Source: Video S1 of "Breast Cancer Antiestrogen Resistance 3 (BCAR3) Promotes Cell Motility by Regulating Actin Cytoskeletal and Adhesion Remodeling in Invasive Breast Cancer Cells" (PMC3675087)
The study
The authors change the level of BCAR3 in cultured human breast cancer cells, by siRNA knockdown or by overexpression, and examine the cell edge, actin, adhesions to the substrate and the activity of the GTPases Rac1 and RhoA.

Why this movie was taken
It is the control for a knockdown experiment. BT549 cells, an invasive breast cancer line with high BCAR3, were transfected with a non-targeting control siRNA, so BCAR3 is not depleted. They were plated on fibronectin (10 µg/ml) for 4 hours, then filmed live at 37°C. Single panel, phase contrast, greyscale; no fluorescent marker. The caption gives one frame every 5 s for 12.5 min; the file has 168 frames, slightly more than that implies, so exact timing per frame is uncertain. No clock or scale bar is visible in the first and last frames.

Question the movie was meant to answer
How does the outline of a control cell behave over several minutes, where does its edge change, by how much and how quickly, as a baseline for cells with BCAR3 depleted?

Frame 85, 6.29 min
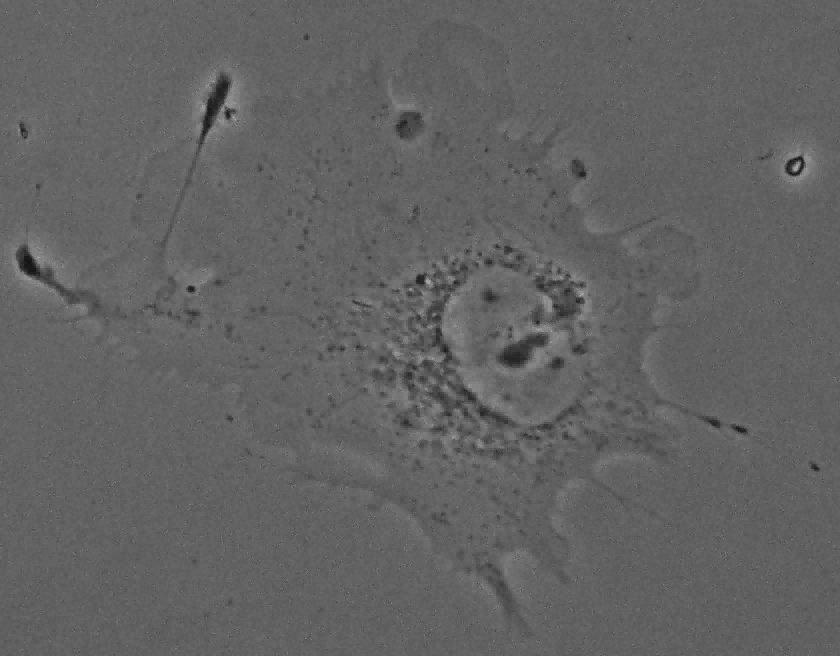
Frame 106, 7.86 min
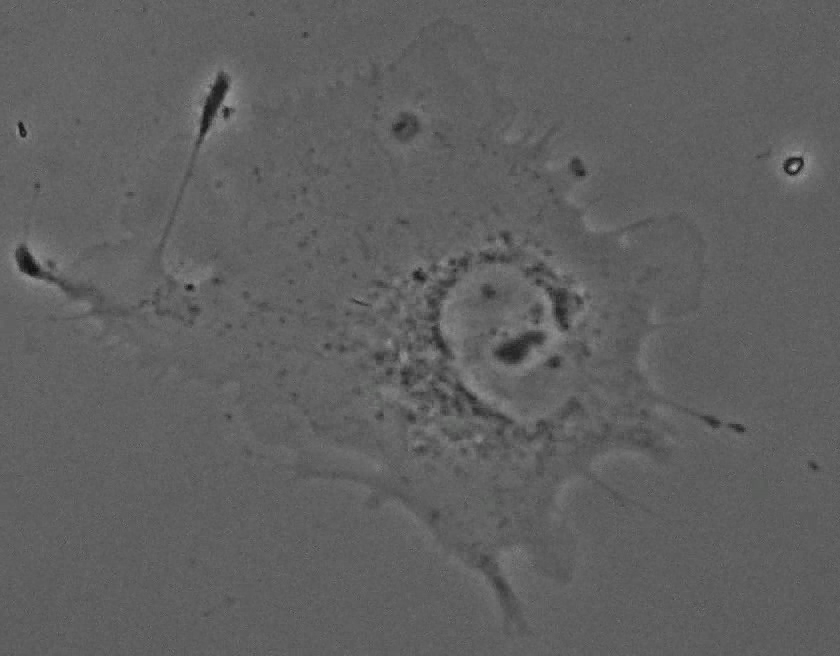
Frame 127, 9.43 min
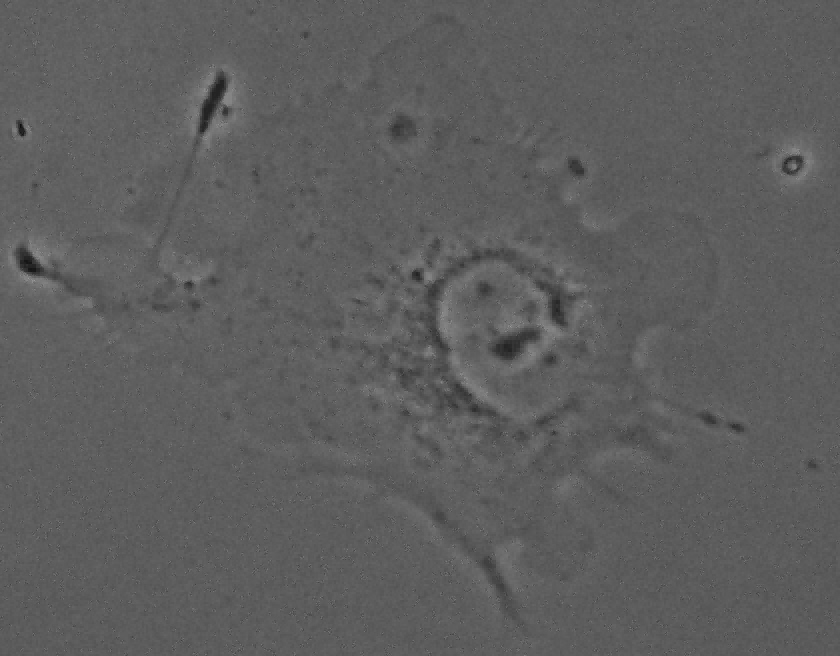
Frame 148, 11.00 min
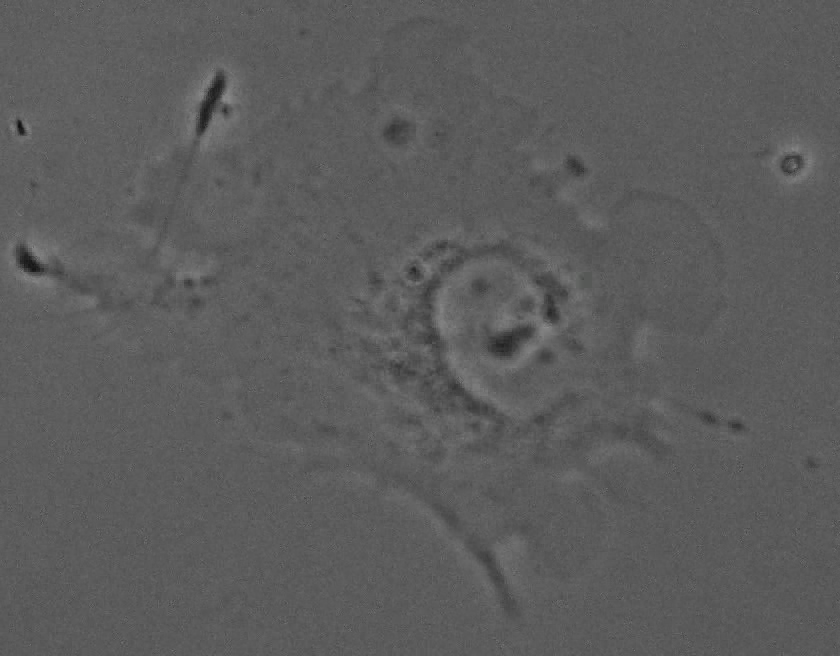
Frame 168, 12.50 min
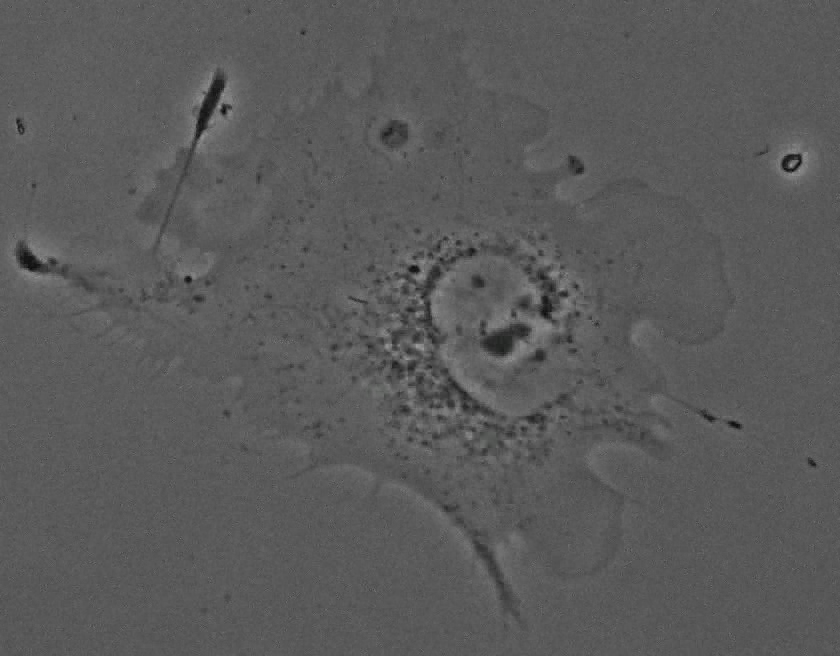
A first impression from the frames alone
Protrusion appears to be handed from the broad lamella to the opposite side, while the nucleus moves toward the losing side. Seen: early gains are mostly at the top lobe and the sheet near the upright strand. Around 6-8 min the top lobe's flank and ragged neighbour withdraw, while the nuclear-side lobe keeps expanding and a second lobe emerges near the lower tip. After substrate drift is removed using outside debris, the nucleus still shifts by about a seventh of its length away from the growing lobes. Known: membrane tension and limited pools of actin or Rac regulators can make distant protrusions compete. Inference: this may be the start of a polarity reversal rather than unrelated patches, with the nucleus lagging or being pulled against the new front. A new local lobe beside the top lobe after about 8.5 min argues against a complete switch.

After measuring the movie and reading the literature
Cell edges take turns, without clear polarity reversal
In one control breast cancer cell, sheets on one side stalled while lobes on the other side kept growing, but the turns overlapped by minutes and one film cannot tell linked competition from unlinked bursts of growth.

What cannot be tested comes first: this is one control cell with one possible switch, filmed for 12.5 minutes with no Rac, Rho or tension readout. Coupling between its sides can be neither proved nor excluded.

The changes themselves are real. After drift removal with three outside debris pieces that agree to 1-2 px, the top lobe stops gaining area by about frame 57-77. The sheet beside the upright strand advances from about frame 20 to 100, then loses about a fifth of its outlined area. The lobe on the nuclear side starts at frame 34, and a second, lower lobe at about frame 70-80. The right lobe and strand sheet therefore grow together for about five minutes: an overlapping relay, not a handover at frame 80. The ragged edge beside the top lobe retracts from about frame 21 and bursts forward again at about frame 125. The lower-left edge retracts throughout.

The nucleus shifts 25-29 px, about one seventh of its length, in two phases. It moves up from frame 17-20, then turns left at about frame 42. Its motion away from the right lobe thus begins 8-11 frames after that lobe appears, which goes against my first reading and is mildly in favour of the first reader. But the strand sheet, on the same axis, had been advancing since frame 14-24, so the turn may equally be movement toward an active front. Motion away from the right lobe is slowest at frames 81-106, around the supposed switch.

Is there competition? Summed left/top and right velocities correlate at -0.64 (p = 0.05, hand-chosen rays), and the right accelerates before the left declines. Unlinked simulated bursts reach that value in 3-15% of runs, depending on settings. The strand sheet's six-minute advance is close to the paper's seven-minute mean (Fig. 1D). In the second BT549 control, Video S5, two lobes extend together by eye. I put unlinked or not demonstrably linked lobes at 65%, competition at 27%, reversal at 6%.

Other movies do not settle it: the knockdown cell makes no large lobes and the MCF-7 cells are clustered.

Fig. 1B outlines this same cell and shows all gains at once, hiding order and loss. I found no passage on sector timing. The nearest opened paper, PMC5436877, already describes out-of-phase opposite lamellipodia and pool competition in melanoma cells; PMC3914813 describes protrusions that come and go in all directions. What is left is one ambiguous example in BT549.

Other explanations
(1) Competition for a shared pool or through membrane tension: about 27%. For: the points listed against my reading. Against: about 5 min of joint growth; re-protrusion beside the top lobe at f125 while the right lobes grow; joint extension of two lobes in S5; one event only. Cannot be excluded.
(2) Start of polarity reversal with a lagging or pulled nucleus: about 6%. For: by the end the newest large lobes are on the nuclear side, and the nucleus turns away from the right lobe soon after it appears. Against: the nucleus was moving before that, never turns toward the new lobes, and its motion away from them is slowest around the switch; the left foot sheet grows to about f133; the film ends too soon.
(3) Artefact of drift, focus or frame conversion: about 2% for lobes and total nuclear shift (debris agrees to 1-2 px). Higher for the exact f42 turn: a near-duplicate pair sits at f43-44, though both trackers agree on the change of direction.
(4) Nuclear rotation or shape change instead of translation: minor; template and nucleolus differ by about 5 px but both move up-left.

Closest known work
Nearest opened: PMC5436877 (passages). Melanoma cells on fibronectin post arrays; random, persistent or oscillatory, with two opposite lamellipodia out of phase, modelled as competition for Rac/Rho pools. Same: the proposed handover and mechanism. Differs: repeated oscillation, patterned substrate, many cells; here one partial event on a flat dish. What is left as new: only a possible example in BT549, unproven.
PMC3914813 (opened, passages): protrusions repeatedly appear and retract in all directions and one that lasts may take the lead; explained by local excitability. Closest to my reading.
PMC13279283 (opened, passages): Rac protrusion raises membrane tension and activates Rho at the opposite side; optogenetics in HL-60, T and epithelial cells.
PMC7463699 (opened, passages): spreading fibroblasts, nucleus positioned rearward; FAK loss gives two opposite protruding regions.
PMC4900667 and PMC5305267 (abstracts only): tension as long-range inhibitor of further fronts or of polarization.

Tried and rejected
My first draft said the nucleus moved away from the right lobe before that lobe began, at unchanged speed. A check refuted this: only the upward motion precedes it, and the speed varies; the claim is withdrawn. Single-ray opposite-sector correlations: mostly weak, unstable with lag. Nuclear speed against edge velocity: no usable relation. Thin-rod template tracking failed (score mostly 0.3-0.6). Lower-left retraction as trigger: it runs from f1, so marks no switch. No automated whole-perimeter outline (contrast too low); hand areas have no repeat error. S6 not opened. A check was an empty run.

